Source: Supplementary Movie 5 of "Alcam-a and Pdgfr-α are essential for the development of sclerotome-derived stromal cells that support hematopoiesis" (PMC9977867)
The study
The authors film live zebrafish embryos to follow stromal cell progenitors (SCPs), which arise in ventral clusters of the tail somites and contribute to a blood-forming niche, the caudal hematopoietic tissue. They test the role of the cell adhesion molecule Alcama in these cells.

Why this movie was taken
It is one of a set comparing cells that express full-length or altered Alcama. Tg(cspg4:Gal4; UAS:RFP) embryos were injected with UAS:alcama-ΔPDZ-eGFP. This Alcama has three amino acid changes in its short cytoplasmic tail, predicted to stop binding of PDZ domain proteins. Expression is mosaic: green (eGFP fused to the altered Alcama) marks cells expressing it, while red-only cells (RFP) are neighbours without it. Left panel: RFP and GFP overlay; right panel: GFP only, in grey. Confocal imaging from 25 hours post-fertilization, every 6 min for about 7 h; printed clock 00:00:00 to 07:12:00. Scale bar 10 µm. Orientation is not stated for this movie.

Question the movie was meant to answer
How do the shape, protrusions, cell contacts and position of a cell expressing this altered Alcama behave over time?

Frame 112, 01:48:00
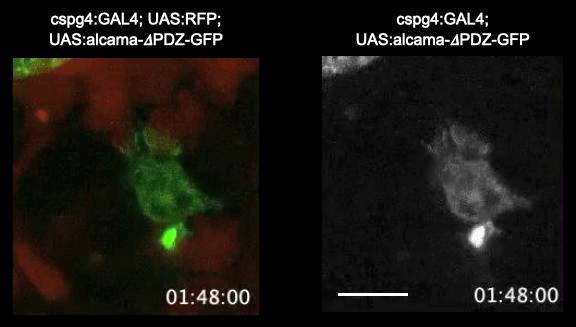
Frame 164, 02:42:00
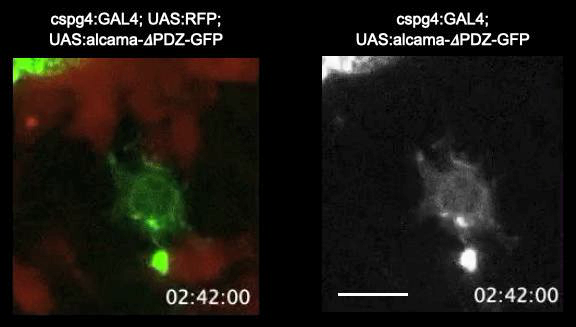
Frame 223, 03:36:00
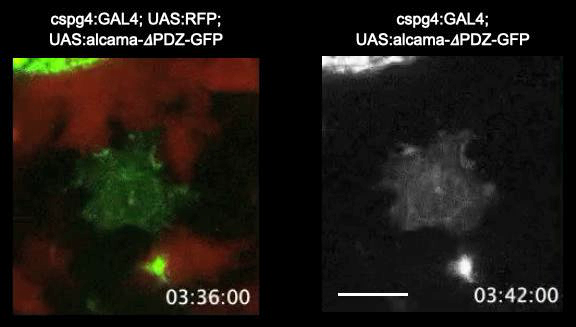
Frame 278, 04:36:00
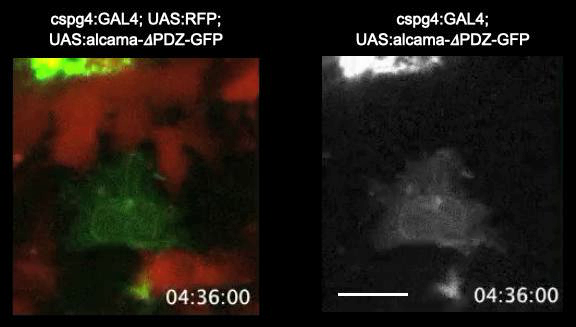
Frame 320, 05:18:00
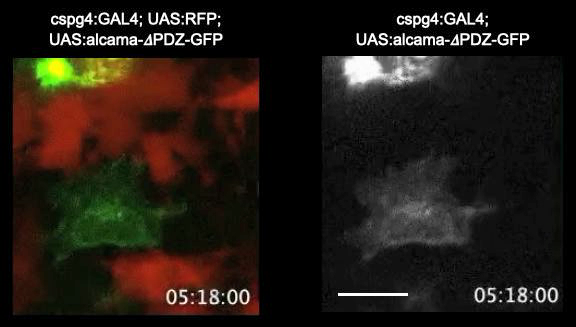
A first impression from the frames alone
Alcama lacking PDZ binding forms lines against RFP-only neighbours, loses them at rounding, and forms them again. Seen: GFP-rich bands line concave edges facing RFP-positive tissue from about 01:24 to 02:06. They are gone in the sphere at 02:24 and similar bands are back by 02:42, lasting until about 04:12. A third accumulation builds from about 05:36 from a spotty patch into a thin line along a neighbour's outline at 07:12. Known: ALCAM family proteins can bind each other between cells, and their tails can link to the cortex. Inference: the altered protein may be captured by Alcama on neighbours and does not need its own PDZ partners to cluster. The repeated loss and return within one cell acts as an internal before-and-after test. Endogenous Alcama in the same cell, or folded membrane, could also explain it.

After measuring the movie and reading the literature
Altered adhesion protein still gathers at cell contacts
In one filmed zebrafish cell, an altered form of the adhesion protein Alcama gathers in bright lines, mostly where the cell meets labelled neighbours, is spread out for two time points as the cell rounds up, and gathers again when it spreads; the contact lines are already in the paper.

This rests on one cell and one rounding event, and the decisive tests (a membrane marker, Alcama-free neighbours, a binding assay) are missing.

A zebrafish stromal progenitor expresses Alcama with three changes in its tail. The first reader saw bright lines at edges facing red neighbours, their loss at rounding, and their return.

The lines are real. Dorsal bands stand out at 1:24-2:06 and 2:48-4:12, are nearly absent at 4:18-5:30, and a new one grows from 5:36 into a line along a red cell. Of 14 bands tracked over at least four time points, 11 mostly touch red tissue. Dorsal bands touch it in 30 of 38 sightings in the middle period and 33 of 38 late, where 0.36 is expected. The first set is not selective, and 46 of all 161 sightings touch no red tissue, including 15 of 18 at 4:18-5:30. Unlabelled neighbours may account for some. Most red-facing edge has no line.

At rounding the cell shrinks in outline, its diffuse signal rises, and total GFP stays flat: the protein is spread, not lost. The main dorsal band ends at 2:06, and new ones are tracked from 2:30 and 2:36. Yet a band on the retraction fibre persists throughout, and a very bright bar lies at its base at 2:30, by eye without a red neighbour. 'Gone' fits only the broad bands at two time points. Mitosis is likely, but no second daughter is seen.

The ordinary reading is best: the outer part still binds, and the protein gathers at contacts. Full-length Alcama also spreads at rounding and makes a new line between daughters. Membrane folds may contribute.

The claim about PDZ partners is untested. Endogenous Alcama is present in these cells. Moreover, Supplementary Fig. 2D places the changes beside the membrane, aligned with mouse's ezrin-binding motif, while the fish C-terminus is unchanged and capped by eGFP in every form. Whether this variant lacks PDZ binding is only predicted.

The source paper already has the core. It reports 'some GFP enrichment at cell-cell contacts' for this form, marks these contacts in this same cell at 02:00 and 03:18, flanking the rounding, and discusses freer clustering. ALCAM at contacts is also known in cultured cells. What remains is one brief dip and return, and a late third line.

Judgement: bands confirmed; facing red neighbours supported in the middle and late periods; loss only partly; mechanism untested; low interest.

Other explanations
(1) Folded, ruffled or edge-on membrane, about 40% as a contributor: for, bands lie in notches between spikes, the 2:30 bar sits at a retraction fibre, 46 of 161 bands touch no RFP, no membrane marker exists; against, the 5:36-7:12 line touches RFP in 17 of 17 points and follows one neighbour.
(2) Mutant carried in cis by endogenous Alcama with a normal tail, about 35%, compatible with the main reading: endogenous protein is present in these cells; not testable.
(3) Mutation leaves PDZ binding unaffected or mainly hits an ezrin site, about 40%, compatible: sequence; against, the authors predict loss of PDZ binding. No binding test was found in the parts read.
(4) Other ligands or matrix, about 10%: fits bands without RFP, as would RFP-negative neighbours.
(5) Panel lag, duplicates, drift or display gain, about 5%: handled by matched frames and relative contrast; late red gain inflates absolute RFP only.

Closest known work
PMC9977867 (opened): same cell, same bands at contacts, same reading with a mechanism; left over is one dip-and-return around rounding and the late line. PMC3383762 (opened by passages): full-length ALCAM localises to cell-cell contacts in uveal melanoma cells, and it cites work where amino-terminally truncated ALCAM disturbs homophilic contacts; no PDZ mutant, no rounding. PMC5816644 (opened by passages) and PMC3518477 (opened by passages): shedding isoforms and substrate spacing; no tail-mutant localisation in passages read. Syntenin/ezrin-ALCAM primary papers cited by the source were not retrieved in 10 searches (29 among them).

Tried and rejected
Rim GFP versus concavity gave no consistent relation. An 8-px RFP threshold called nearly all rim RFP-near, so it was replaced by the Otsu distance count, which is itself weak before 2:30, where 66-70% of all rim counts as near RFP. Cross-movie contrast ratios rejected for ΔN and for later full-length frames (merged or saturated objects). Integrated GFP falls about 18% at 2:36 and recovers, giving no support for a halving at division. The ridge detector does not show loss at 2:18-2:30, because it picks up fibre and rounded edge; the loss rests on rim contrast, the end of the main band track, and the eye.

